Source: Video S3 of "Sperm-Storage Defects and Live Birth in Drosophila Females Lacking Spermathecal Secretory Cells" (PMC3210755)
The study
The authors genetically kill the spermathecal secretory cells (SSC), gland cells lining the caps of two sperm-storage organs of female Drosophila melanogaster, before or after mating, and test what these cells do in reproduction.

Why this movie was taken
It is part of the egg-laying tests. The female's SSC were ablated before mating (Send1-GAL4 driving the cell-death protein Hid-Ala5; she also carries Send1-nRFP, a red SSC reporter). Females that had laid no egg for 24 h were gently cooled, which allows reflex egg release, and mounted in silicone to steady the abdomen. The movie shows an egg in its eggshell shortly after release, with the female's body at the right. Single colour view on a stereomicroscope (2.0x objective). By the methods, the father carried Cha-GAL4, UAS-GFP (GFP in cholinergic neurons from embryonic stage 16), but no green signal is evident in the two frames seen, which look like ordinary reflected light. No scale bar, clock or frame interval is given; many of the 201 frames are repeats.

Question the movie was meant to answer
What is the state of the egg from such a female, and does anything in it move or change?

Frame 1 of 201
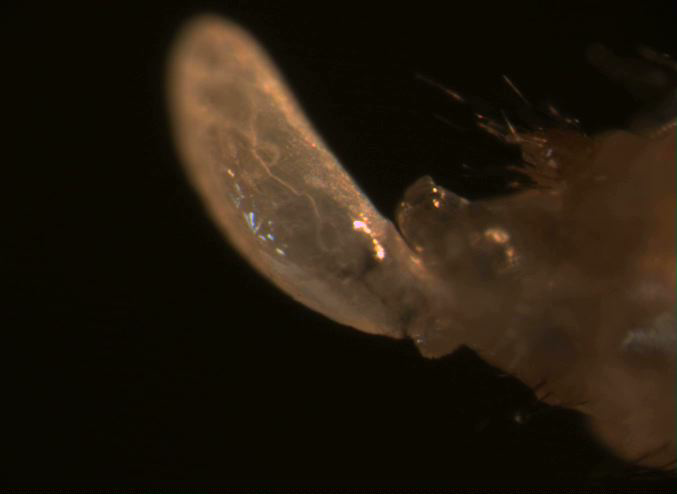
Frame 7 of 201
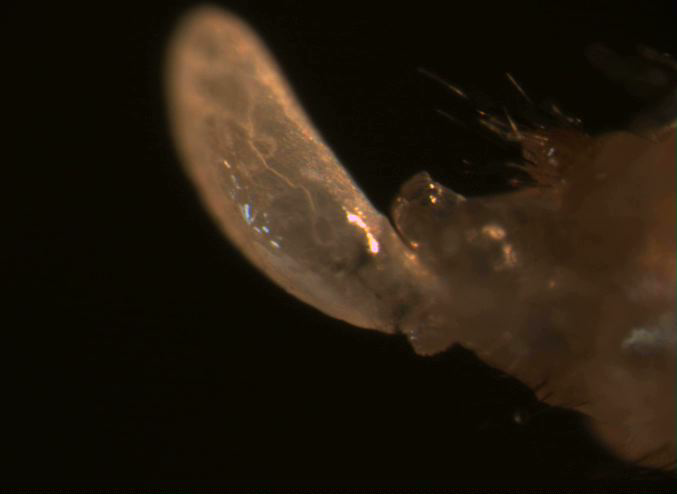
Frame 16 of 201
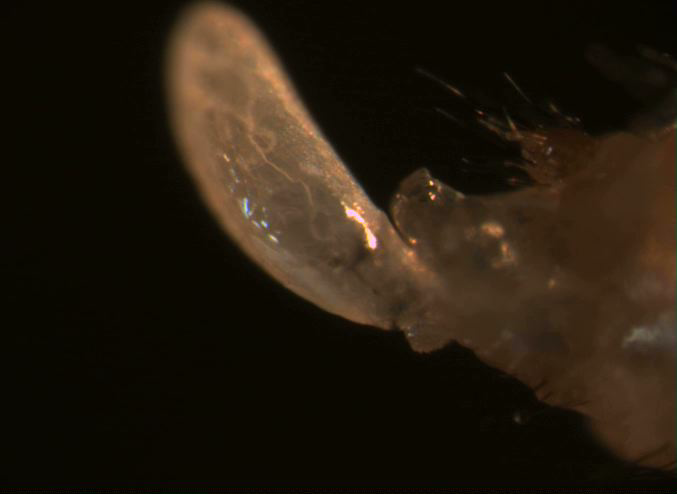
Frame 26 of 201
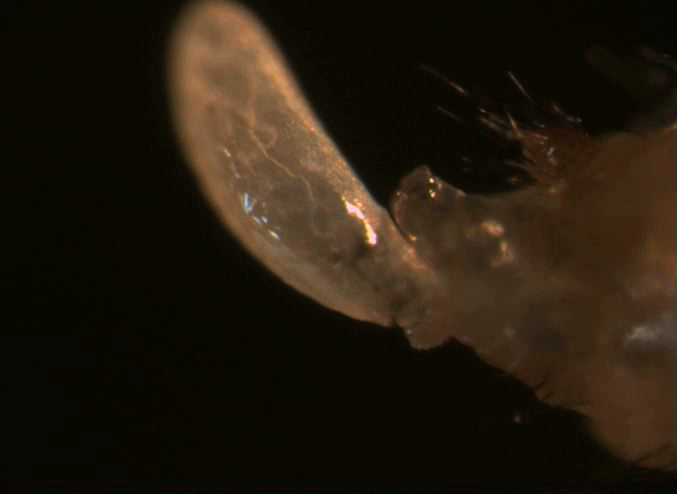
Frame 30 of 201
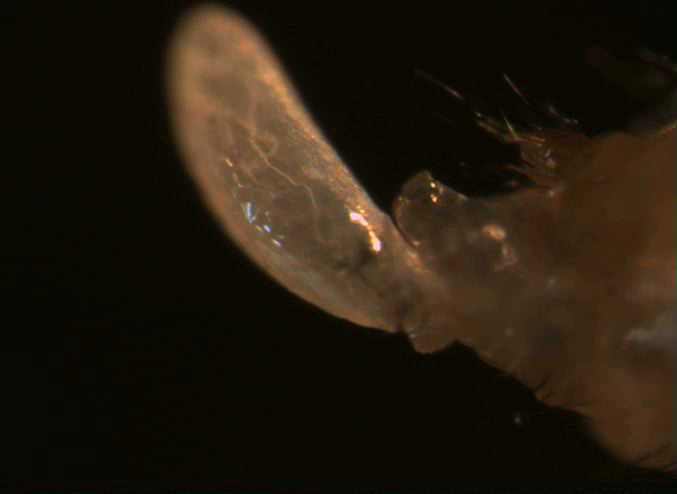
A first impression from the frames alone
A just-released egg already holds an advanced embryo or near-hatching larva, so development apparently went on inside the mother. Frames: from the first frame the closed shell contains a winding branched tube, a side loop, dark lobes separated by paler bands, and dark-edged tissue near the held end. Uniform yolk is not seen. Knowledge: Drosophila melanogaster normally lays an egg soon after it is fertilised in the uterus, and formed organs take many hours of embryogenesis. The background says this female had laid nothing for 24 h. Inference: the egg was fertilised and kept in the uterus while development continued, a live-bearing-like state in an egg-laying species. Loss of the spermathecal secretory cells may therefore impair laying while leaving fertilisation and embryogenesis possible, although one female without controls cannot show the cause.

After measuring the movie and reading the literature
Fly egg already holds a formed larva
One egg just released by a fruit fly lacking certain gland cells already contains what looks like a nearly ready-to-hatch larva, so it most likely developed inside the mother, which is exactly what the source paper reports as live birth.

What this movie cannot test comes first. It has no clock, no control egg and no fluorescence view, so where the embryo developed must come from the paper. And I found no dissections of control females that had likewise laid nothing for 24 h, so the cause is not settled here.

A Drosophila melanogaster egg is normally laid soon after fertilisation, when it holds little more than yolk. The one egg in this movie is different. From the first frame its closed shell contains a pale winding tube with a side loop and branches, dark lobes at the free end, and dark-edged parts at the end gripped by the mother. The file holds 45 distinct images among 201 frames, and eight patches can be followed through them with median correlations of 0.96-0.99, while surface glints change shape.

Most movement is the egg swinging as a whole. One internal event stands out: around frame 157 the held-end match falls from 0.97 to 0.69 and recovers to 0.93, and the lower tube falls from 0.93 to 0.81 and recovers, while sharpness barely changes. The hook-like dark edge visibly rearranges. Left out of the fit, that patch departs by 3.79 px, but other end patches reach 3-4 px too in some frames, so displacement alone is weak. The other tube patches stay within 1.44 px; I could not confirm the tracheal movement that the authors describe.

The best explanation is that the egg was fertilised, kept in the uterus and developed there almost to hatching. The paper says exactly this. Its title announces live birth, and this video's legend describes a fully developed embryo with moving mouth hooks and trachea shortly after release. Eight of 16 ablated females that had not laid for 24 h held a late embryo or live larva in the uterus. Figure 4B shows another released embryo with paternal GFP in its neurons. My naming of trachea and mouth hooks is inference from shape and position.

The first reader was right about the egg and its meaning, and suitably cautious about cause. The causal claim rests on egg counts: ten of 18 ablated females had a nearly eggless day followed at once by a day of more than ten eggs, against one of 15 controls with any nearly eggless day. Laying was normal on days 1-3 and after postmating ablation, and a later study of female glands blamed ovulation rather than egg release.

The other figures, supplements and movies concern sperm or drivers. The observation is real, correctly interpreted, and the headline of its own source, so nothing is left as new.

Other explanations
1) Developed outside the mother while stuck to the ovipositor. Against: cooling, reflex release, filmed shortly after, and 8 of 16 comparable females had the embryo or larva in the uterus. For: nothing in the file gives the time since release. About 3%. 2) Degenerating or unfertilised egg whose folds mimic organs. Against: a stable branching tube with a loop, one held-end rearrangement, GFP neurons in a sister case. For: convincing tracheal movement was not measured. About 2%. 3) Reflections or shell folds. Against: the saturated highlights change shape and brightness while tube and lobe patches persist at correlations 0.81 or higher. Below 1%. 4) On cause only: any female that has laid nothing for 24 h may hold an advanced embryo whatever her SSC. Not excluded; no matched control dissections found. It does not alter what the movie shows.

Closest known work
Nearest: PMC3210755, the source (opened): same movie, same conclusion, plus dissections, GFP staging and reported hatching inside the mother. Nothing is left as new. PMC3210743 (opened): companion primer, calls it the first report of ovovivipary in this species. PMC3628084 (opened): impaired gland secretion in D. melanogaster reduces laying through ovulation rather than egg release; differs on cause, does not dispute this egg. PMC9376107 (opened): SSC vesicle-pathway knockdown reduces egg laying; the passages read do not report retained larvae. PMC10219952 (opened): cites facultative ovoviviparity in D. sechellia (Markow et al. 2009, not opened); natural, another species.

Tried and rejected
Raw phase correlation and first-frame tracking were confounded by egg swing and the search limit (values pinned at -25 px; shell patches slid along the edge) and were not used. The in-sample fit excluded the first image and last two and let each patch hide its own motion; a leave-one-out fit on all 45 images with a wider search replaced it. That showed end patches other than the held end also reach 3-4 px, so displacement alone was rejected as proof of motion; the correlation drop at 152-161 without loss of sharpness was kept. Tracheal movement, stated in the legend, was not convincingly measured. GFP staging is not possible in this reflected-light movie. Videos S1 and S2 are not controls. Searches returned no independent report of retained larvae after SSC loss.

